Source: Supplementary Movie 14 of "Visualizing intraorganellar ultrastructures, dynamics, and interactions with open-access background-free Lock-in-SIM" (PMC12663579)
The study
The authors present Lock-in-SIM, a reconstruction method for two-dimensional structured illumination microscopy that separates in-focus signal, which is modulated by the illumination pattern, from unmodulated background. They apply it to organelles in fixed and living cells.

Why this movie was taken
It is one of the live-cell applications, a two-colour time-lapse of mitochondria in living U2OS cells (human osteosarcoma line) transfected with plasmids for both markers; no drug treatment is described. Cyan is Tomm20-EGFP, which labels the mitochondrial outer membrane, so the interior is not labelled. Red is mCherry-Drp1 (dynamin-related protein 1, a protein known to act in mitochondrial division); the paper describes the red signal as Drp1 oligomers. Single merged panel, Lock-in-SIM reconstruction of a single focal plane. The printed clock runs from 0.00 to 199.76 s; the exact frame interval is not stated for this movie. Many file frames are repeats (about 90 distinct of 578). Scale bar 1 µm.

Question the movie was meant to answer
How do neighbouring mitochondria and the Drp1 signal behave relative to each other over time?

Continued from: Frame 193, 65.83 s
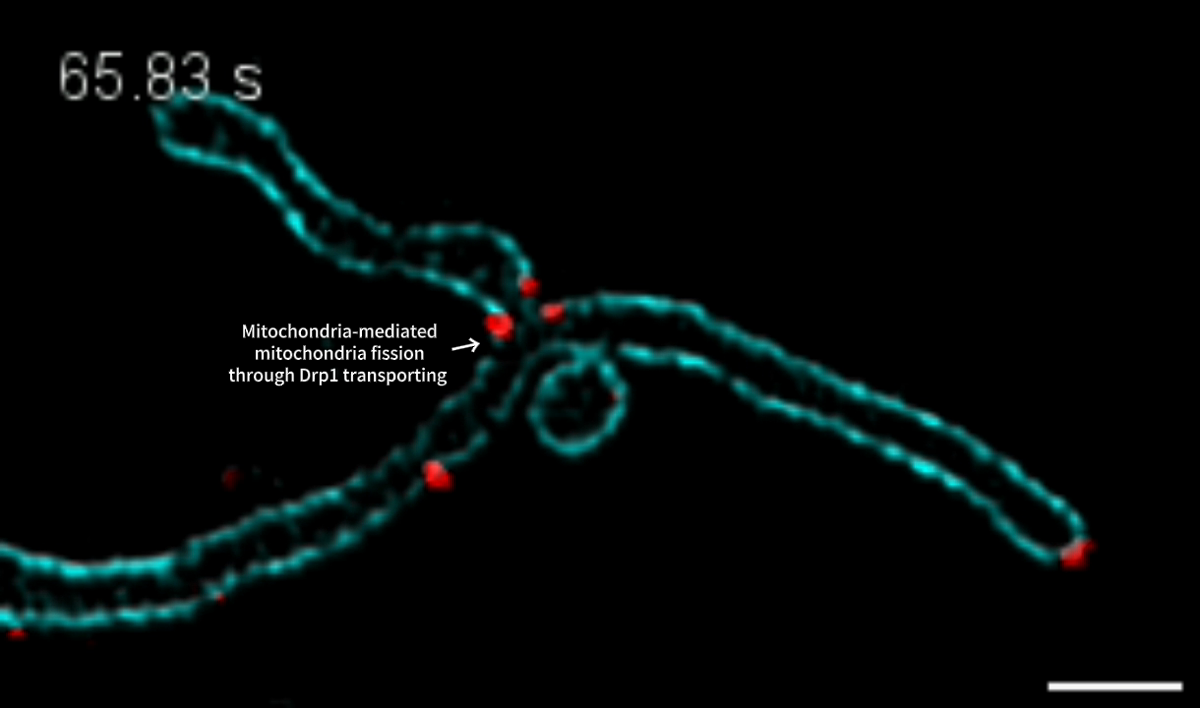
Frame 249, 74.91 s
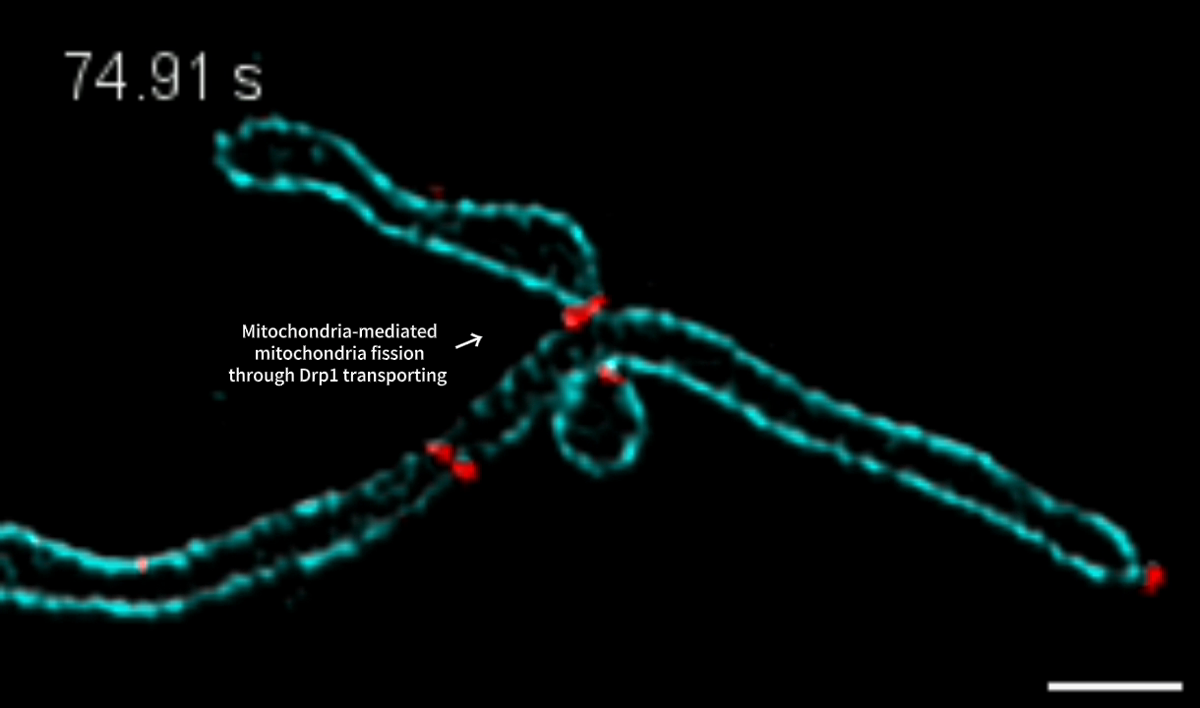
The Drp1 flanking the upper arm's lower end closes into a band across it, the clearest sign yet of constriction there. Two spots sit on opposite walls until 68.1 s. By 70.4 s the walls taper into one short bar, which briefly splits at 72.6 s and spans the tip again at 74.9 s, about 0.38 µm long, still as wide as an ordinary tubule. A collar assembling on a tapering end would explain this. The long arm's junctional spot disappears as the bar forms, so it may have joined it. Between 72.6 and 74.9 s the long arm shifts about half a micrometre, and the bar and upper arm about a quarter of a micrometre the same way, suggesting cytoskeletal pull on ends still tethered or connected; fission remains unproven.

At the second mitochondrion's neck, Drp1 forms a line across the tubule at 70.4 s, opens into two spots, then narrows from about 0.4 to 0.25 µm by 74.9 s, with the outer membrane beside it. This neck can evidently be re-engaged repeatedly.

Drp1 reappears by 70.4 s where the round body touches the long arm, about 13 s after it last marked that contact, and now persists: a recurring Drp1 site at an organelle contact, without visible division.

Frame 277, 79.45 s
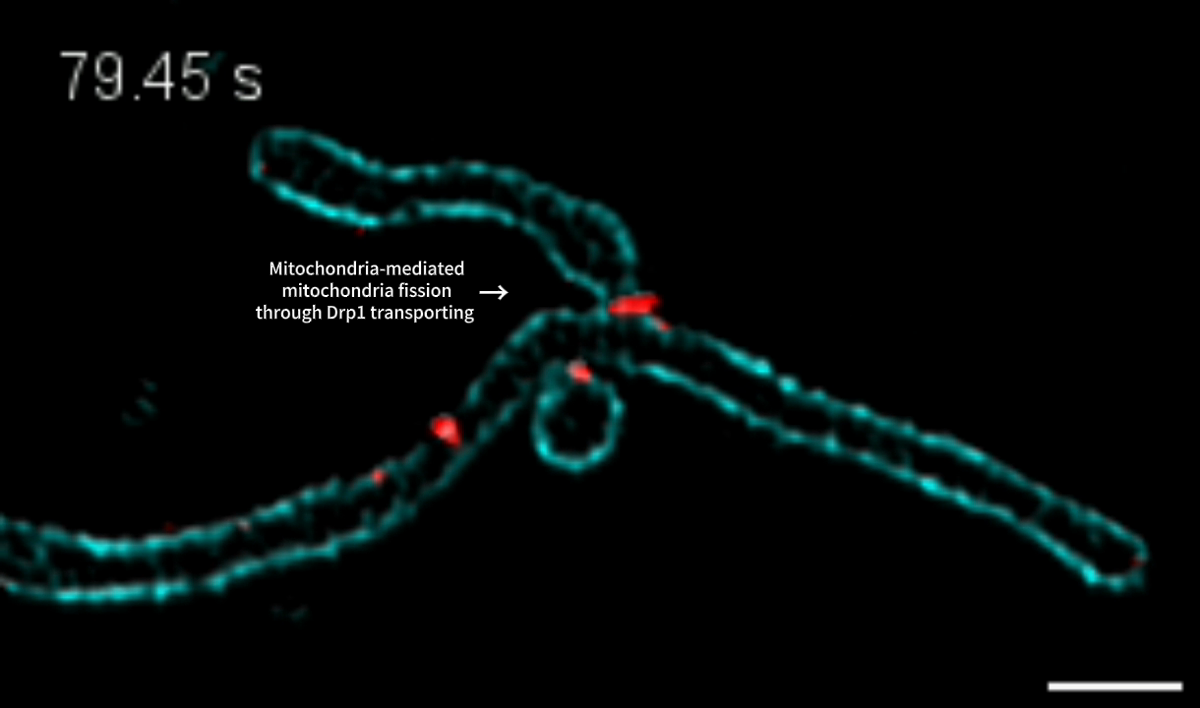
The constriction at the upper arm's lower end holds, and the Drp1 bar travels with it. Both move about 0.4 µm toward the long arm while the round body drifts the opposite way. The bar therefore stays with the arm end, which slides along the membrane beneath. The arm could be a separate mitochondrion riding over its neighbour or a branch on a migrating neck. By 79.5 s a Drp1 speck also extends onto the long arm's wall. The walls still converge on the bar without a gap, so fission remains unproven.

Beneath it, the pod and long arm now look like one tubule, the upper outer membrane running almost uninterrupted between them. This strengthens the case for fusion, though close overlap remains possible without an interior label.

At the pod's neck, Drp1 drops from one wall and by 79.5 s occupies the other, while the opposite wall runs past: another engagement without division. Drp1 persists at the round body but mostly leaves the long arm's tip. The upper arm's swollen end evens out.

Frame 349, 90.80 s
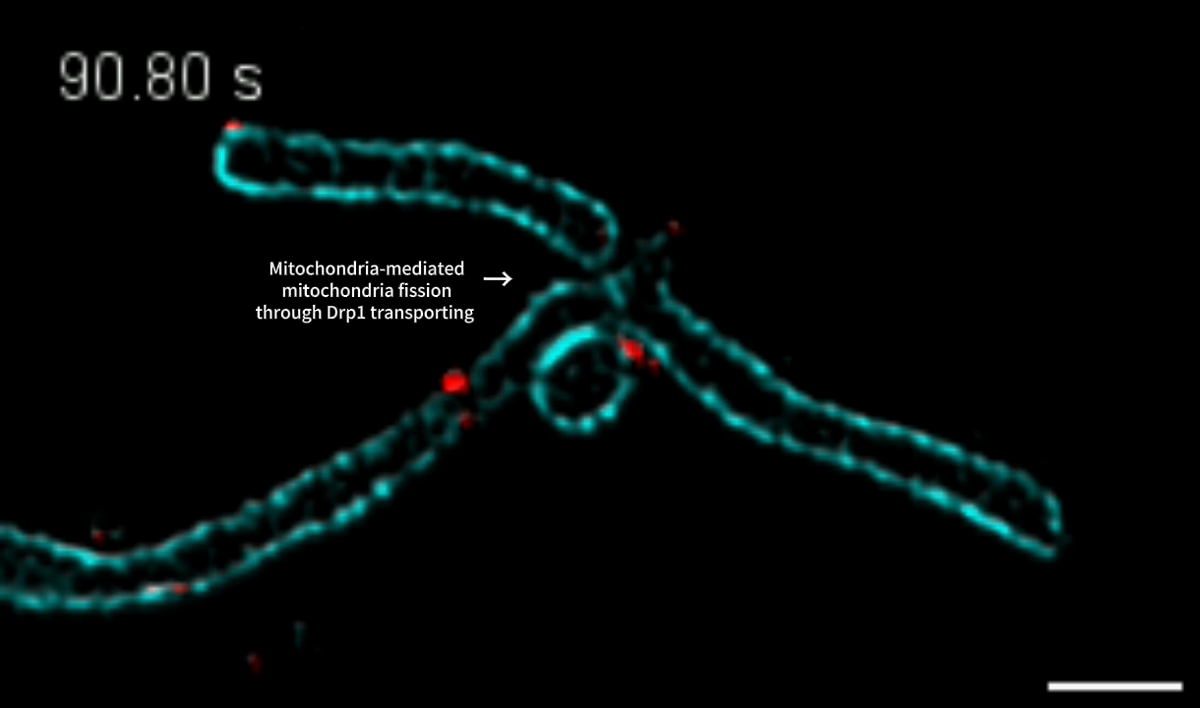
The upper arm now parts from the membranes beneath it, the movie's best candidate so far for completed fission. Drp1 contracts from a bar about 0.37 µm long to one compact cluster, 0.28 µm across at 81.7 s and 0.23 µm at 86.3 s. It stays at the arm's tapered end through 88.5 s, when it is smaller and overlaps the outer membrane. By 90.8 s the cluster is gone, the arm has a rounded, closed end and a narrow gap separates it from the pod. In other U2OS cells productive Drp1 likewise tightens, to about 0.2 µm, just before scission, but then usually lingers on a new end (PMC4755738). The contraction therefore supports fission here, while the abrupt loss is less typical; release of an already divided, tethered end could look the same.

Both arms shift about 0.3 µm the same way in that step while the round body barely moves, suggesting cytoskeletal pull helped part them. The long arm now ends beside the pod in a faint spur bearing a Drp1 speck, possibly a neck remnant carrying the leftover Drp1. This weakens my earlier case for pod–long arm fusion; overlap is as likely.

At the pod's neck, Drp1 nearly vanishes by 86.3 s, then returns, without division. Drp1 near the round body persists, ending mainly beside the long arm's wall.

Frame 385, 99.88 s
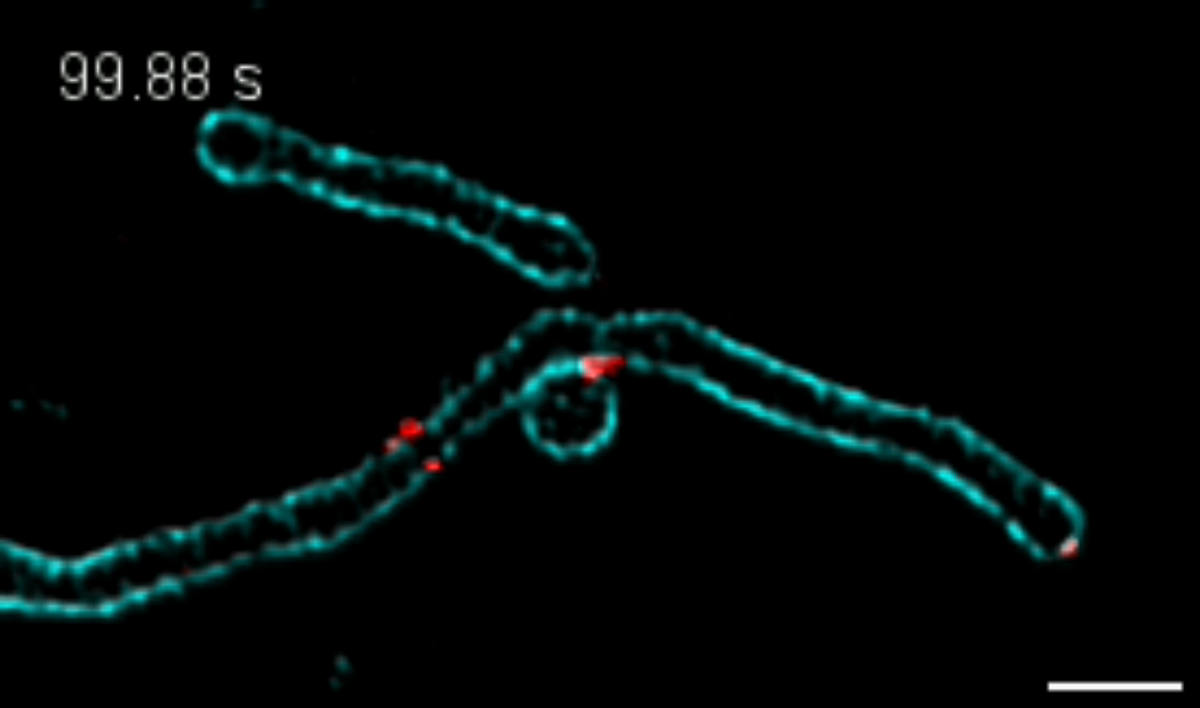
The separation of the upper arm is now well supported: its rounded, closed end stays about 0.2 µm or more clear of the pod through 99.9 s, with little or no Drp1 left there. This fits oligomers disassembling after scission, though earlier division with tethering is still possible.

The long arm seems to exchange partners. At 93.1 s it bends sharply and its walls are faint beside the pod; by 95.3 s both outer-membrane walls run from pod to long arm in one smooth arc, the spur gone. This revives the fusion case I had weakened. By 99.9 s, however, a notch and faint cross-wall appear at the join, directly opposite the Drp1 beside the round body. They could mark a new constriction or two abutting ends that never fused.

At the pod's neck, Drp1 flanks both walls, weakens on one, then flanks them again without division. Drp1 also returns to the long arm's closed tip, while the upper arm's far end rounds into a bulb without obvious Drp1.

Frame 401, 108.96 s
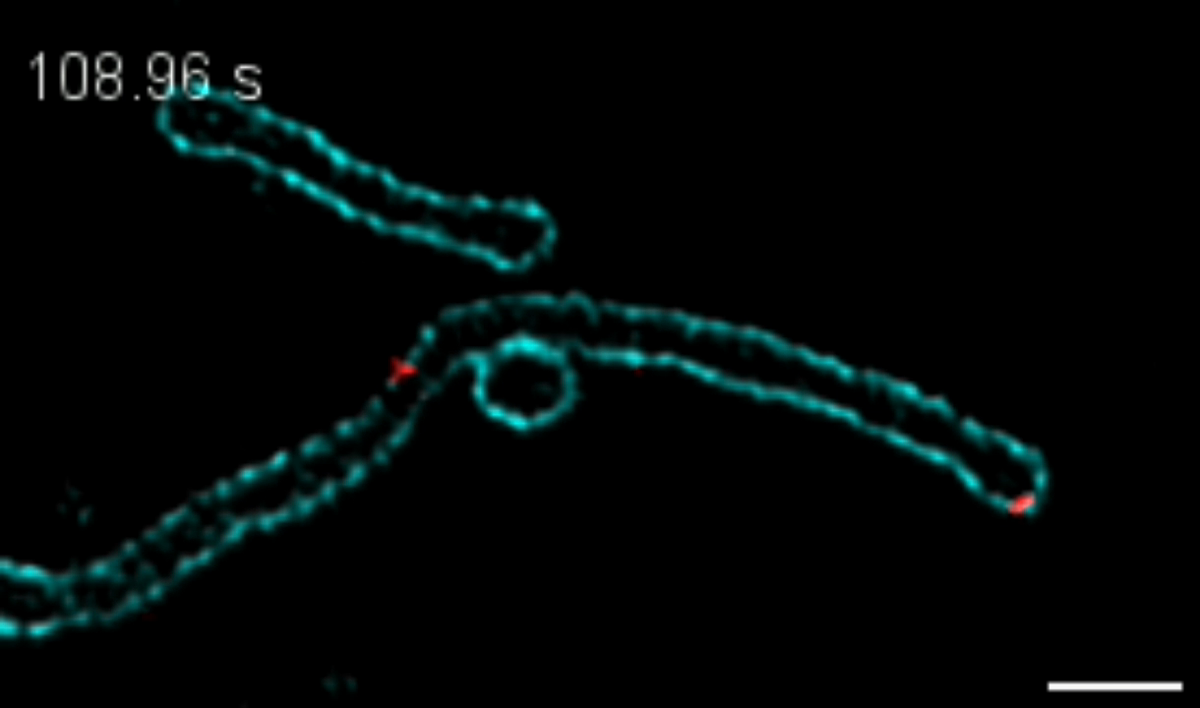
The long arm and pod now behave as one mitochondrion, which strengthens the fusion case. The notch and cross-wall I raised as a possible constriction at 99.9 s are gone by 102.2 s, and both outer-membrane walls run smoothly through the join to 109 s. Without an inner-membrane or matrix marker, full fusion remains unproven. The Drp1 where the round body touches this tubule shrinks by 106.7 s and is gone by 109 s, while the contact persists, so Drp1 is not needed to maintain it.

At the pod's neck, Drp1 bridges the tubule at 102.2–104.4 s, breaks into spots at 106.7 s, and ends as one cluster on one wall. The neck is still narrow, but the opposite wall passes it faintly: another collar-like assembly without visible fission.

The upper arm stays separate. Its near end briefly forms a waist and bulb by 104.4 s, with only fleeting Drp1 specks nearby, then evens out, probably through mechanical deformation. Drp1 fluctuates but remains at the long arm's closed tip.

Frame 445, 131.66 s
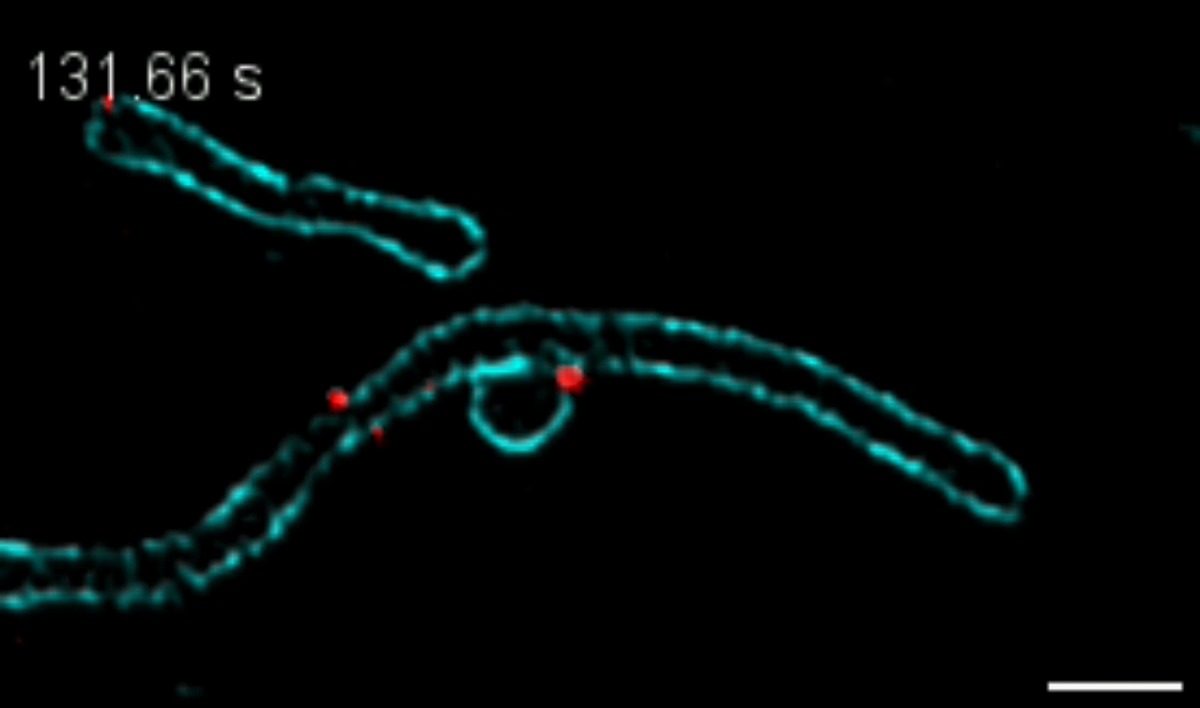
The second mitochondrion's neck continues to recruit Drp1 without dividing. Flanking spots close into a bar across a clearly narrowed tubule at 115.8 s, but by 120.3 s the bar has opened and walls run past it. The walls break at the neck at 122.6 s, yet are traceable again by 127 s, and Drp1 ends as one large spot and an opposite speck. Repeated partial assembly that relaxes before scission fits, though focus may contribute to the break.

Drp1 returns to the round body's contact with the fused-looking tubule as a speck at 113.5 s, persists and enlarges by 131.7 s, when faint membrane crosses the tubule beside it. A small partner marks the tubule's opposite wall at 127 s only. The round body's upper outline is now incomplete there. This may be remodelling at the contact; neither fusion nor a new division is shown.

The long arm's tip Drp1 forms a cap at 115.8 s, then largely disappears. The upper arm again bends and bulges reversibly, then retreats about half a micrometre by 131.7 s, confirming that it moves independently. Drp1 visits it meanwhile: a cluster lies within its outline at 124.8 s, and at 129.4 s spots mark both walls just behind the bulbous end, then vanish by 131.7 s with the arm intact.

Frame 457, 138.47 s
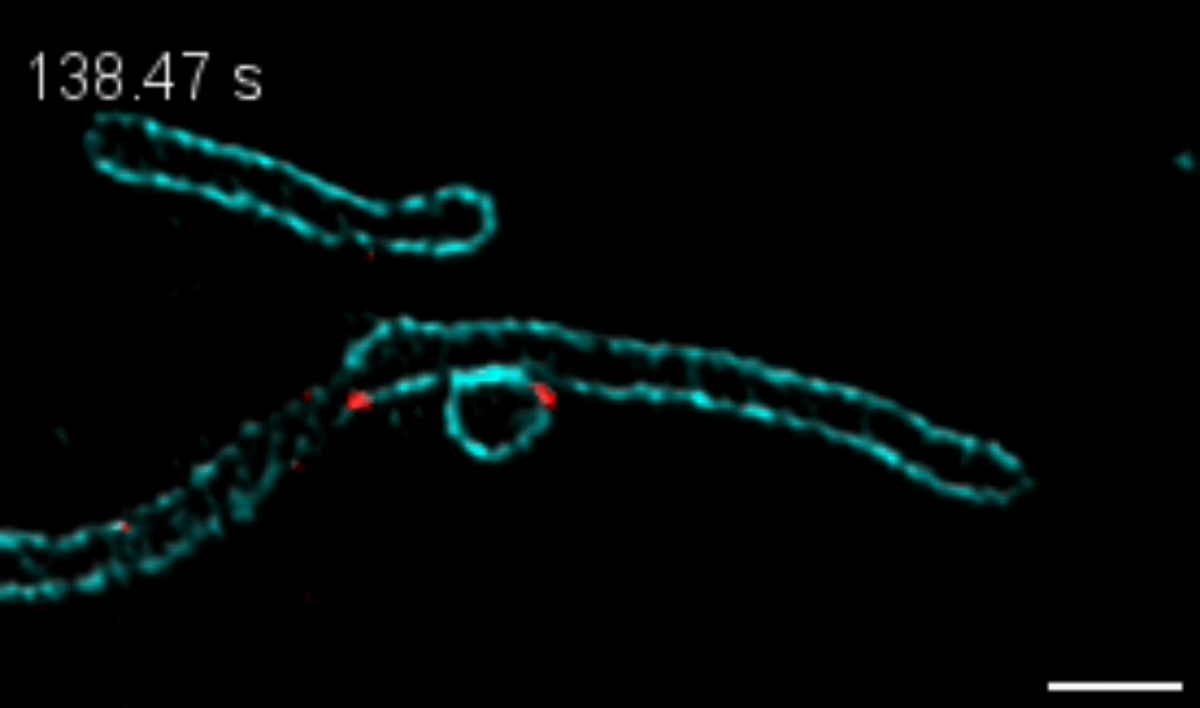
The neck of the second mitochondrion again exchanges its Drp1 rather than building on it. By 133.9 s the large spot on one wall is replaced by a single cluster on the other, beside a faint cross-wall. At 136.2 s only weak specks remain and both walls run past, so that cross-wall was not a completed division. By 138.5 s a strong cluster is back. The outer membrane on the pod side tapers toward it from a sharp shoulder, while the tubule behind turns faint and disordered. That could be renewed constriction under strain, or that stretch leaving the focal plane; no gap shows.

The Drp1 at the round body's contact persists and shifts about 0.2 µm with that body, suggesting it is attached there. The round body's outline is closed again along a flattened, Tomm20-rich interface, and the membrane crossing the tubule has faded, so the earlier incomplete outline was probably not fusion.

The upper arm stays separate and bends upward near its end, with only Drp1 specks.

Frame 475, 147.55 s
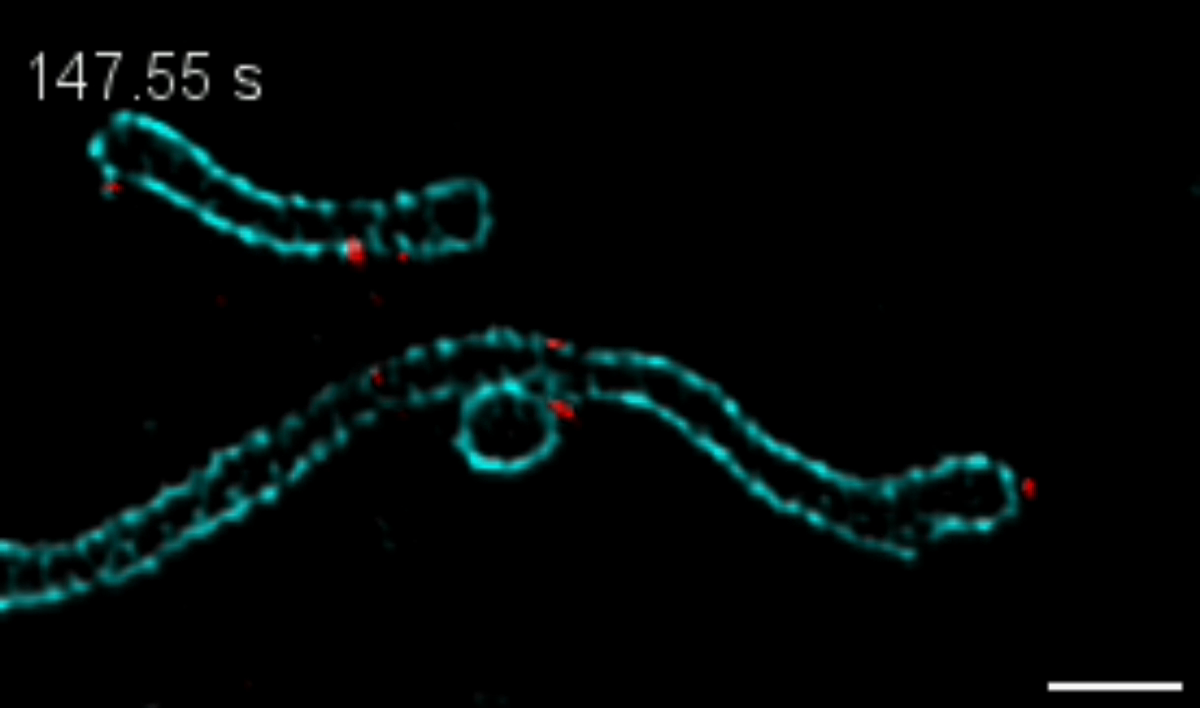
Drp1 engagement at the second mitochondrion's neck winds down without division. The large cluster weakens by 140.7 s, and by 143 s both walls run past scattered spots. By 147.6 s the sharp shoulder has straightened, with only a speck left, so the earlier disorder was probably focus or tilt, not scission.

Drp1 instead gathers on the separated upper arm, forming a lasting cluster on one wall from 140.7 s. The arm pinches to a waist ahead of it at 143 s, then reopens. By 147.6 s the cluster lies about 0.4 µm nearer the arm's end, roughly where that waist was, beside a faint cross-wall. Drp1 may be sliding or reassembling toward a pre-narrowed site; no gap shows.

The Drp1 at the round body's contact also gains a partner on the tubule's opposite wall at 147.6 s, where the outlines are interrupted. This could be a new collar at the pod–long arm join, but it rests on one time point.

The long arm buckles into an S after 143 s, probably under cytoskeletal force, and Drp1 reappears at its tip.

